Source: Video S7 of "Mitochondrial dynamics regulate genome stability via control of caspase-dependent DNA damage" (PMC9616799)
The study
The authors work with cultured cells in which mitochondrial fusion, fission or function has been altered, and study DNA damage, permeabilisation of the mitochondrial outer membrane, and where BCL-2 family proteins sit in the cell.

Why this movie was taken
It is one of a pair comparing cells without and with mitochondrial fusion. This file is most likely the fusion-competent one: Mfn1/2-/- mouse embryonic fibroblasts (MEFs) given back MFN2; this is inferred from file order, as there are no labels. Cells stably express GFP-BAX (green), a pro-apoptotic protein that moves between cytosol and mitochondria. There is no separate mitochondrial marker. The method is fluorescence loss in photobleaching (FLIP): 5 frames are taken, then a letterbox region covering about a third of the cell is bleached with 405 and 488 nm light (about 14 s), and imaging continues. Live Airyscan imaging, single panel, one frame per second, 37°C, no printed clock. Scale bar probably 10 µm (from the matching figure).

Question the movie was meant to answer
Where in the cell is GFP-BAX signal found before and after bleaching, and how does it change with time?

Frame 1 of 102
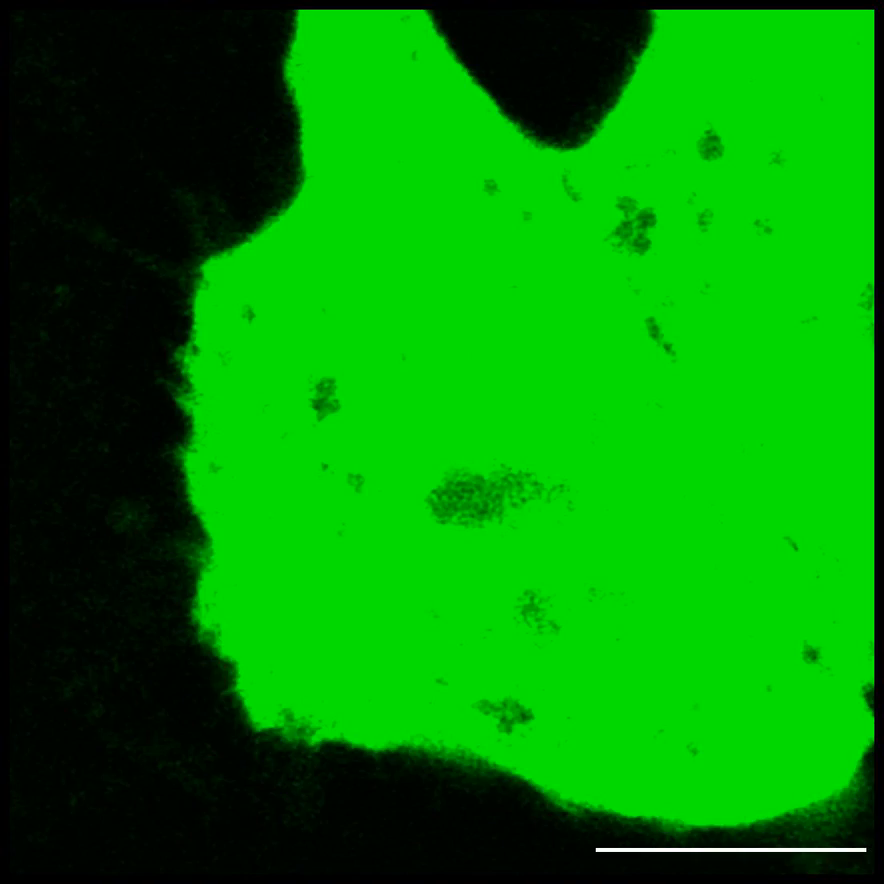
GFP-BAX in a healthy fibroblast is mostly a soluble protein of the cytosol, and that is the pool dominating this field before any bleaching. In other cells, inactive BAX keeps binding the mitochondrial outer membrane and returning to the cytosol, which pro-survival BCL-2 proteins promote in some systems (PMC5020405), though in mammary cells BCL-xL instead held BAX on mitochondria (PMC3594749). Under strong apoptotic stress BAX inserts, oligomerises and permeabilises that membrane.

Here GFP-BAX fills the flat cytoplasm right up to a ruffled free margin and into the extension beside the concave edge. The signal is clipped at maximum, so mitochondria carrying extra BAX cannot be told from cytosol, and neither the nuclear envelope nor a border between touching cells could be seen. Two dimmer patches near the middle, the larger about 5 µm long, are where a nucleus could lie and may be nucleoli, which soluble proteins enter poorly; smaller clusters nearer the edges are probably vesicles or vacuoles. GFP-BAX is therefore probably in the nucleus as well. Nothing blebs or shrinks to suggest apoptosis.

The bleach will test how BAX is divided between these pools. Freely diffusing BAX should pass through the bleached region and lose its fluorescence across the whole cell, whereas BAX held on membranes outside that region should stay fluorescent. If this cell does have MFN2 restored, its mitochondria should be able to fuse, but their shape is hidden for now.

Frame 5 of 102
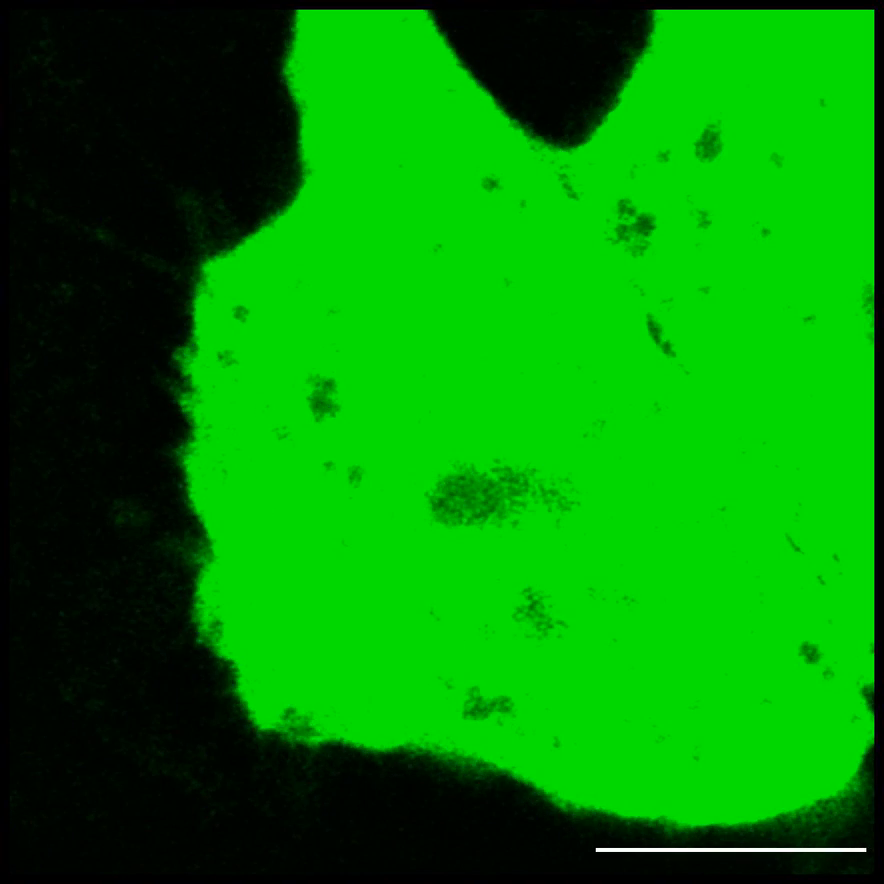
Over this pre-bleach baseline, GFP-BAX keeps the same distribution: it fills the cytoplasm to the margin, with no new clusters that can be made out and no blebbing or retraction. Four seconds is short, and the clipped signal would hide modest exchange between cytosol and mitochondria, so this shows only that no gross redistribution is under way before the bleach.

The structures that exclude GFP-BAX differ in how much they move. One irregular dim patch near the lower cell edge travels progressively toward the ruffled margin, by about 0.9 µm if the bar is 10 µm, and changes outline. That pace would suit a vesicle or vacuole group being carried or jostled in living cytoplasm, but its identity is unknown. The two central patches keep their places and shapes, as expected if they are nucleoli anchored in a nucleus, and the cluster below the concave edge also stays almost in place. Such persistence fits real structures displacing the protein rather than detector noise.

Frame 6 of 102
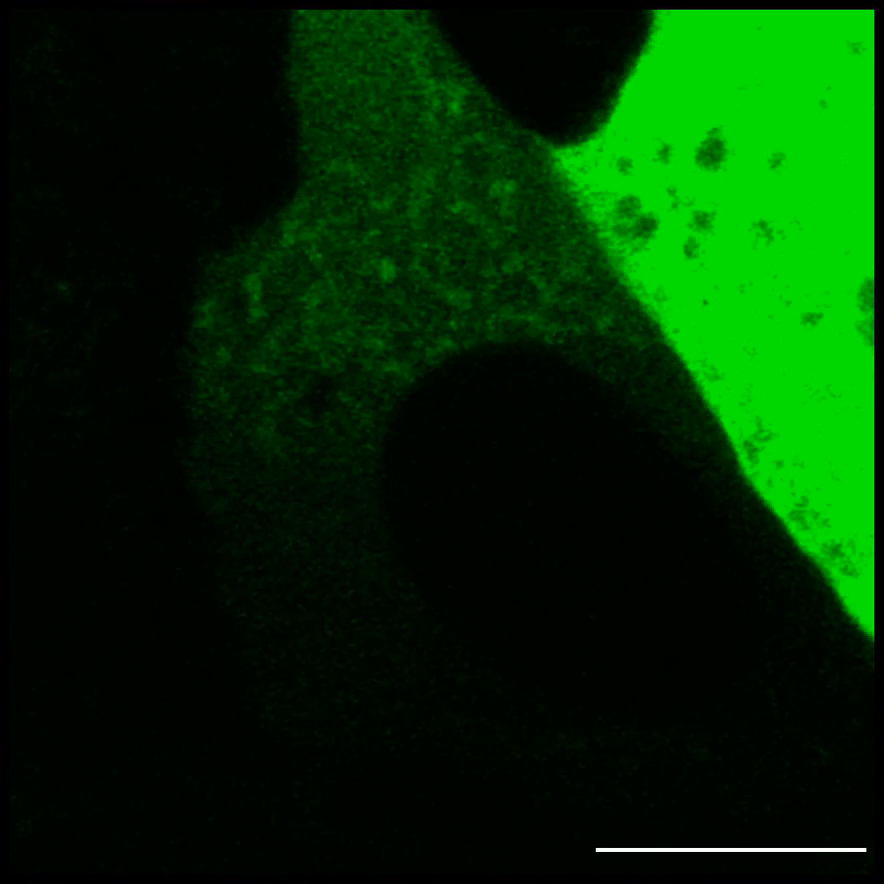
Bleaching about a third of the cell for roughly 14 s has drained most of its GFP-BAX, including beyond the darkest lower part, where the box probably lay. Most BAX must therefore be soluble and mobile enough to diffuse through the bleached zone. Signal survives mainly in the upper cytoplasm and extension, more than ten times stronger there than below the nucleus. It is partly haze and partly a web of short rods and spots that resembles mitochondria holding BAX, though no marker confirms this. Such rods are missing from the darkest part, as expected if mitochondria there were bleached directly.

The nucleus now appears as an empty oval, down to the level of the background. Its GFP-BAX was soluble enough to be bleached, and no retained pool is visible there. The two central dim patches seen before the bleach fall inside this oval, so they were most likely nucleoli.

Beyond a sharp diagonal border the signal is still saturated. That area is almost certainly a neighbouring cell, which kept its BAX because the cytoplasms are not continuous. Its excluded organelles stand out more than before the bleach, so it may have lost a little fluorescence or shifted in focus.

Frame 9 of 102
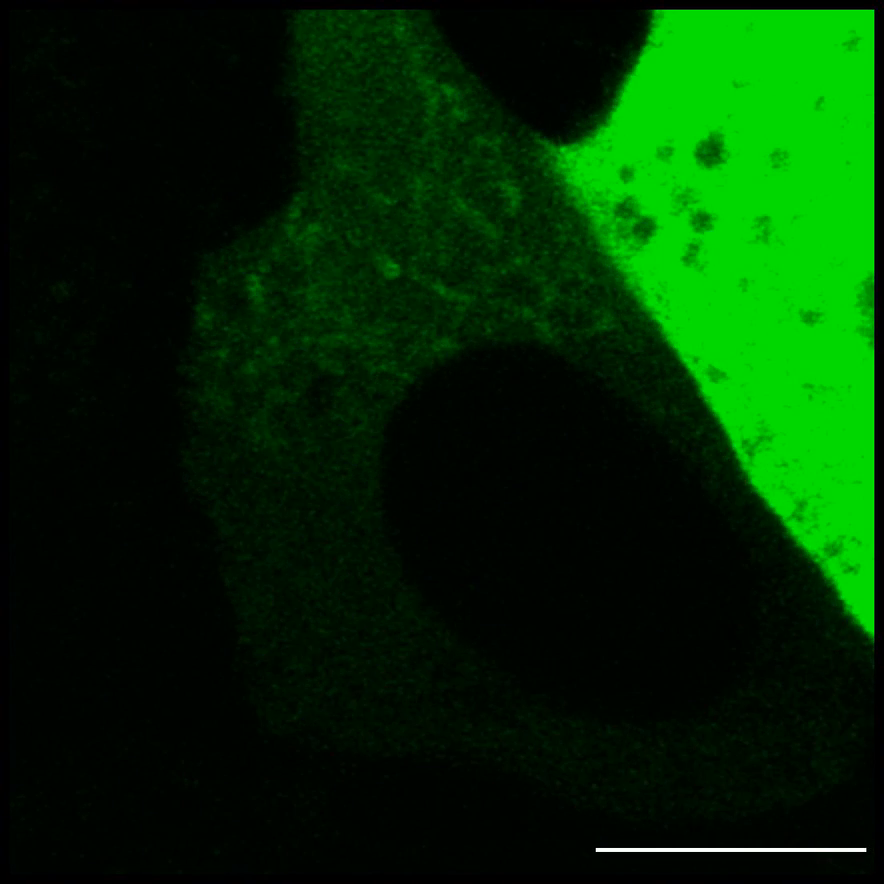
The soluble GFP-BAX that escaped the bleach is now spreading back through the cytoplasm. Over three seconds the drained cytoplasm below and beside the nucleus fills with a haze that reveals the cell's lower margin, still weakest on the far side of the nucleus from the surviving pool, while the cytoplasm above the nucleus loses about 15% and the extension about a quarter. The bleached cell's total signal hardly changes. This loss and gain fit diffusion evening out a small surviving pool, since new synthesis would be far too slow and the neighbour stays saturated.

The nucleus stays dark as the cytoplasm around it refills. GFP-BAX, at roughly 48 kDa, falls in the 40–60 kDa range often cited as the soft limit for passive passage through nuclear pores (PMC9437005), so the envelope should delay its return.

The retained pool keeps its pattern: a bright spot above the nucleus persists throughout, and by the end a thin thread nearly 3 µm long runs from beside it. Such shapes suit elongated mitochondria carrying BAX, as expected if MFN2 permits fusion, but without a marker this is tentative. A curved rod already lay near the spot, so the thread is more likely a mitochondrion moving or straightening in the plane than new BAX recruitment.

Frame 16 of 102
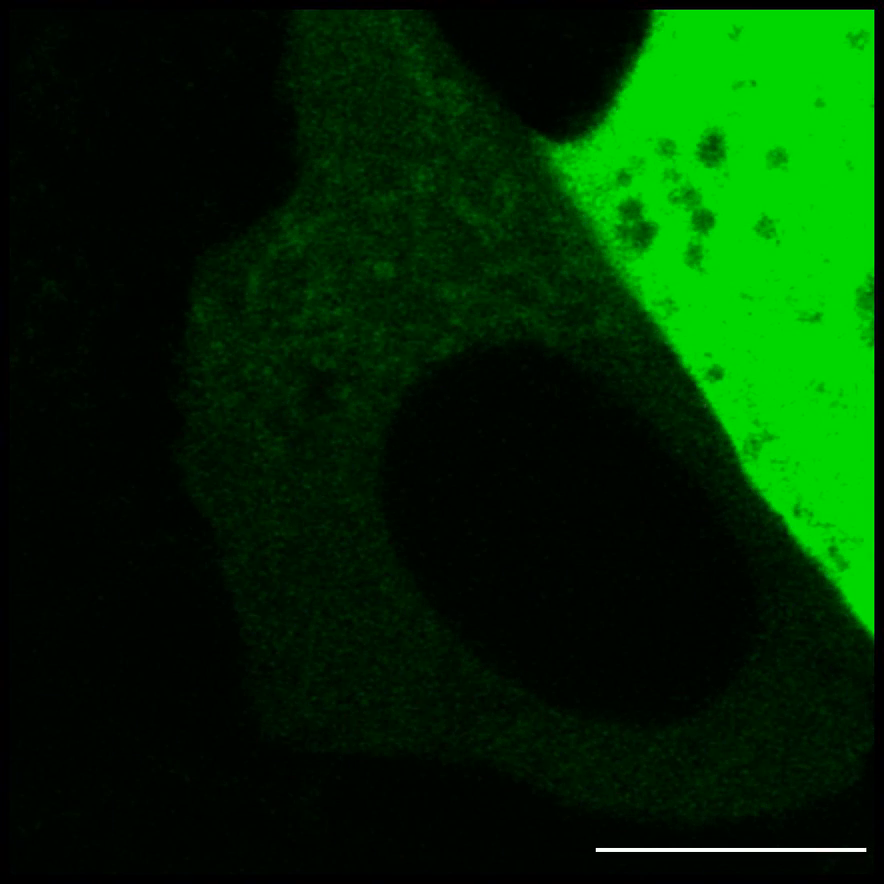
Soluble GFP-BAX is still evening out through the cytoplasm. Over seven seconds the bleached lower cytoplasm brightens steadily until its rim stands out all around the lower side of the nucleus, and the extension fades. The cytoplasm above the nucleus is still about one and a half times brighter than below. That gradual approach to an even level is what diffusion of the surviving protein would give.

The nucleus is almost empty, at only 3–4% of the surrounding cytoplasm, and its lower edge is now sharply outlined. This strengthens the view that the envelope slows BAX entry far more than the cytoplasm slows its spread.

The retained, probably mitochondrial web is fading: its contrast against the haze drops by about a quarter, and the spot above the nucleus dims with it. Contrast across the web falls smoothly, with no general loss and recovery as a focus shift would give. A single thread beside the spot blurs and sharpens again about two seconds before the end, probably because it moves through the plane. BAX leaving mitochondria for the cytosol, as retrotranslocation does in other cells, is the likeliest cause, because the bleached cell's total signal does not fall. Nothing here shows BAX clustering or the cell shrinking.

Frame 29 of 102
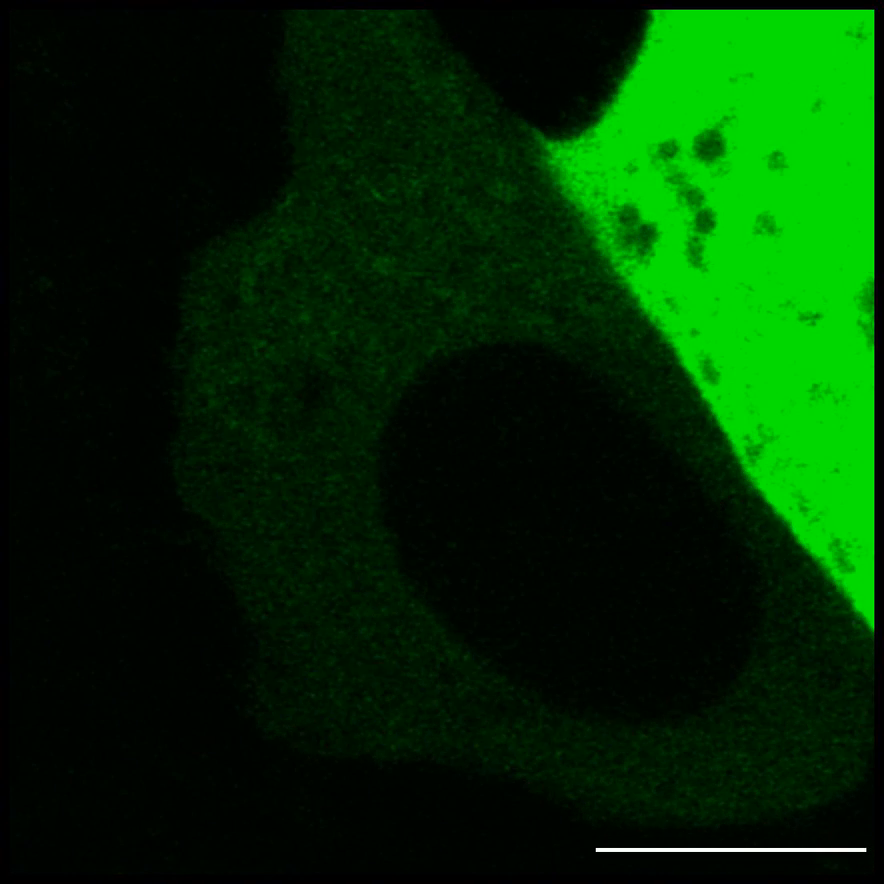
Soluble GFP-BAX has now nearly evened out through the cytoplasm. Over these 13 seconds the cytoplasm below the nucleus gains about a quarter, while the extension and the haze above the nucleus fade toward the same level, leaving only a small excess above.

The retained, probably mitochondrial pool keeps losing contrast and is now at about half its first post-bleach level. Rods above the nucleus remain but sink toward the haze, and the spot, though dimmer, is still distinct. The loss follows one smooth decay, with a half-time near 14 s in this region. The bleached cell's total signal holds steady meanwhile, so bleaching by the imaging light cannot explain it, and the nuclear edge stays equally sharp, which argues against defocus. Labelled BAX leaving mitochondria and being replaced by mostly bleached molecules from the cytosol is therefore the best reading. It suits inactive, weakly bound BAX, although without a marker the structures are only presumed to be mitochondria.

The nucleus has begun to refill. Its signal rises steadily to about 7% of the cytoplasm 23 seconds after the first post-bleach frame, as expected if GFP-BAX passes the pores slowly. No BAX clusters form, and the cell remains spread.

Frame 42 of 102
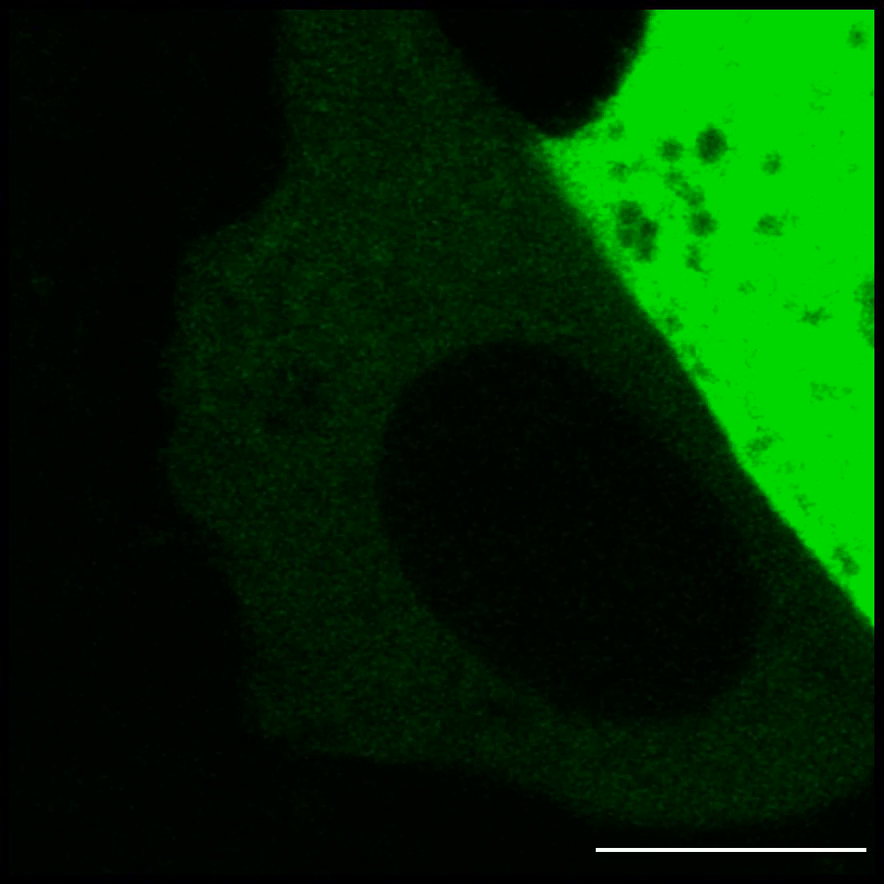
GFP-BAX in the cytoplasm has reached a near-steady, almost even distribution, while the retained pool continues to drain into it. The web of rods falls to about a third of its first post-bleach contrast, leaving the bright spot above the nucleus and a few faint fragments. The cell's total signal still does not fall and the nuclear edge stays sharp, so weakly bound BAX exchanging with the mostly bleached cytosolic pool fits better than focus drift or imaging bleaching. It is not proof of retrotranslocation, since no marker shows that the structures are mitochondria.

The nucleus is slowly filling: its signal rises to about 11% of the cytoplasm 36 seconds after the first post-bleach frame. The larger presumed nucleolus lags behind the nucleoplasm, as it would if the protein were really inside the nucleus rather than light from cytoplasm above and below. The neighbour stays saturated, so it cannot report small losses.

The cell's free side edge beside and above the nucleus advances by roughly 0.2 µm while the nucleus stays in place, so this is protrusion rather than stage drift. This cell neither shrinks nor blebs, and no bright new BAX clusters appear.

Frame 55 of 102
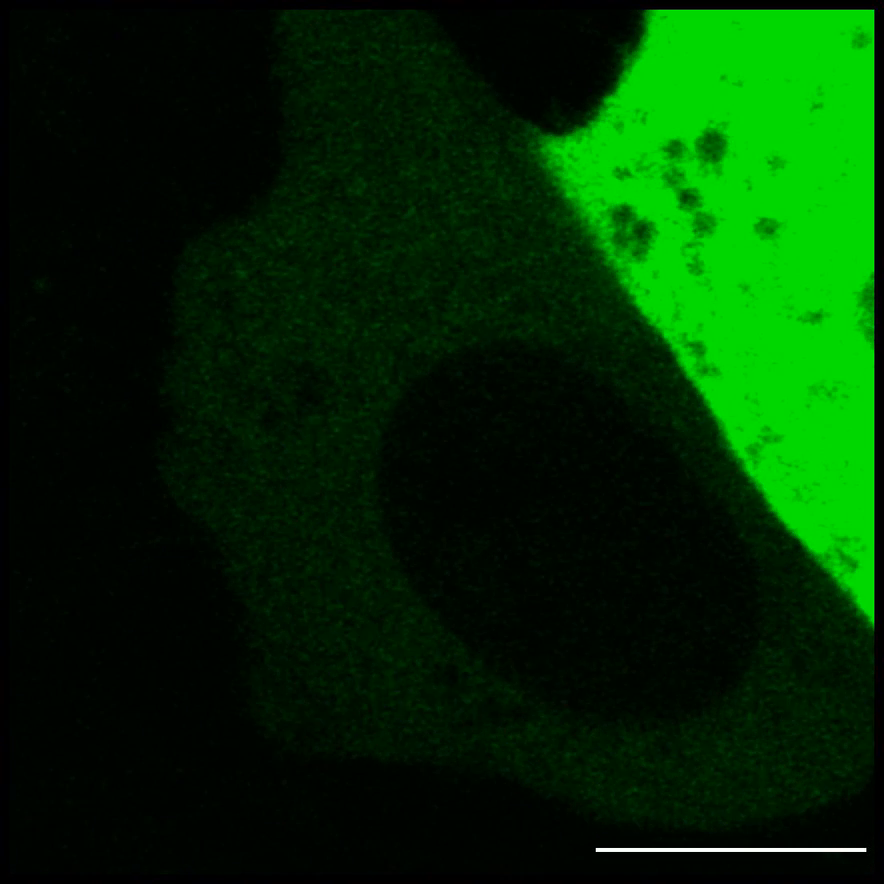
GFP-BAX in the bleached cell is now mainly one evenly mixed cytosolic pool, but it has not stopped moving: it is still entering the nucleus. The haze around the nucleus holds its level, while the nuclear signal climbs from about 11% to 15% of it by 49 seconds after the first post-bleach frame. The nucleoli emerge as darker areas in the places they occupied before the bleach, and the nuclear edge stays sharp. Both argue that this is BAX passing slowly through the pores rather than out-of-plane haze, though some bleached GFP regaining fluorescence inside the nucleus could contribute.

The retained pool keeps fading. Rods are barely separable from the haze, while the spot above the nucleus is much dimmer but can still be made out. Continuing, one-way loss fits exchange of weakly bound BAX with bleached cytosolic molecules.

Small organelles beside the nucleus exclude the protein and stand out as dim holes, as expected if the haze is mainly soluble BAX. They are probably vesicles. In the saturated neighbour, small excluded organelles near the border shift and regroup while the larger ones stay nearly in place, consistent with ongoing organelle motion. The bleached cell neither shrinks nor blebs, and no new BAX clusters appear.

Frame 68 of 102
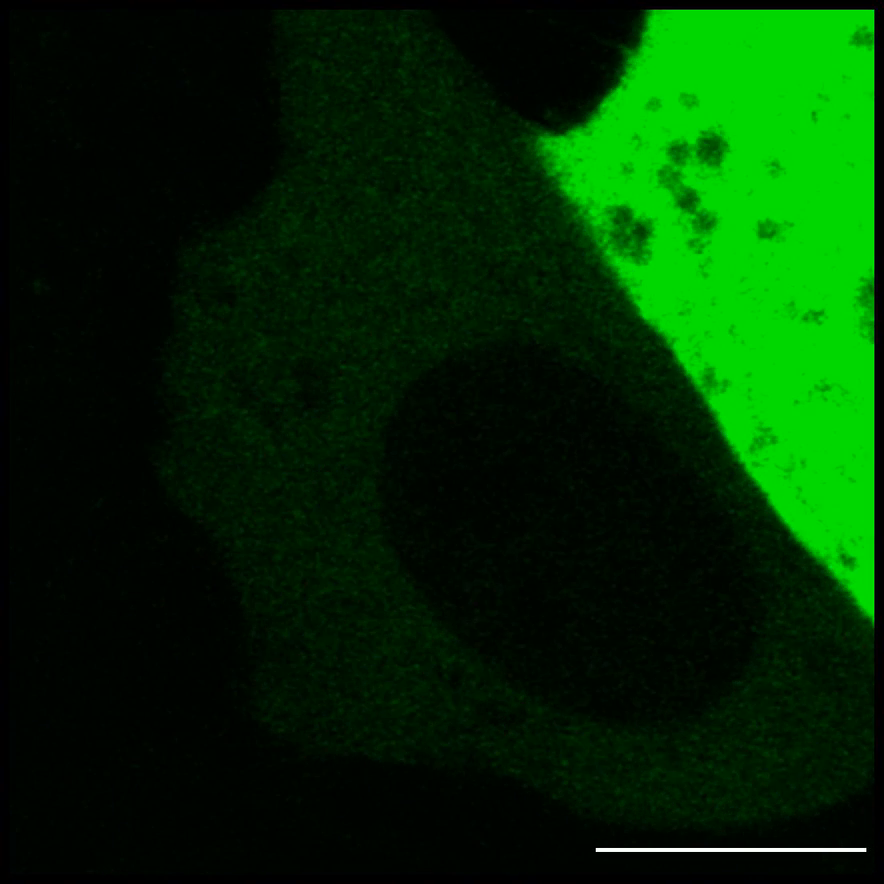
GFP-BAX in the bleached cell's cytoplasm stays at its mixed, near-steady level, while the nucleus continues to gain it. Nuclear signal rises to about 19% of the cytoplasm 62 seconds after the first post-bleach frame. The nucleoli stay much darker than the nucleoplasm, a pattern that cytoplasm above and below the nucleus could not produce, so slow BAX entry is the likely cause.

The haze is nearly even on all sides of the nucleus. The rods are gone, the spot above the nucleus is only a trace, and one faint bright patch remains beside the excluded organelles next to the nucleus. If much fluorescent BAX were still held firmly on mitochondria in this focal plane, it should show against such a low background, so any remaining bound pool is small. Bound molecules that are already bleached would be invisible.

In the neighbour, the large excluded organelles hold their places while small ones along the border shift and change outline, so traffic there continues. The bleached cell stays spread, with no blebbing and no new BAX clusters, giving no visible sign of apoptosis.

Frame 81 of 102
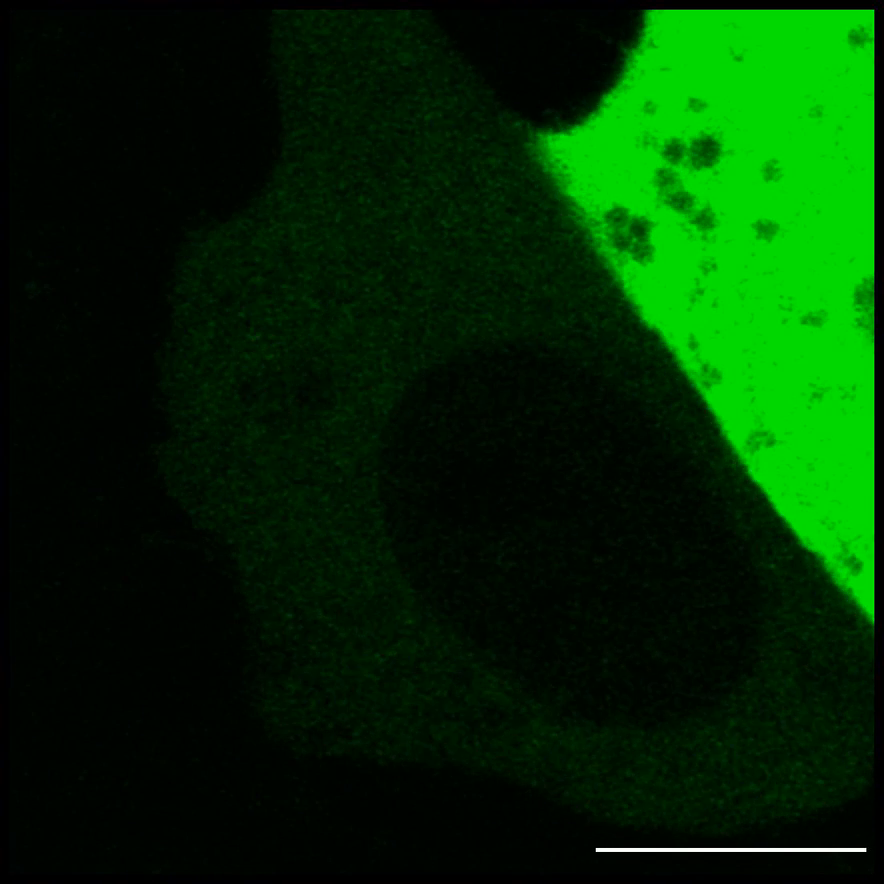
GFP-BAX keeps entering the nucleus of the bleached cell while the cytoplasmic pool stays mixed and loses only a few per cent. Nuclear signal reaches about 24% of the cytoplasm 75 seconds after the first post-bleach frame, with the nucleoli still dark. The nuclear edge is as sharp as before; it only looks softer because the contrast across it is shrinking, so the gain is not a focus change.

The rods have not returned, and the spot above the nucleus is lost in the haze. Only the faint patch beside the excluded organelles still stands out, about one and a half times the nearby cytoplasm. That strengthens the case that little fluorescent BAX is still firmly held on mitochondria in this plane, although bound molecules that are already bleached would be invisible.

Dim holes beside the nucleus persist, probably vesicles displacing soluble BAX. In the neighbour, the large excluded organelles keep their grouping, with movements of only about 0.1 µm, while the smallest ones near the border rearrange independently. Neither cell blebs or shrinks, and no new BAX clusters appear in the bleached cell.

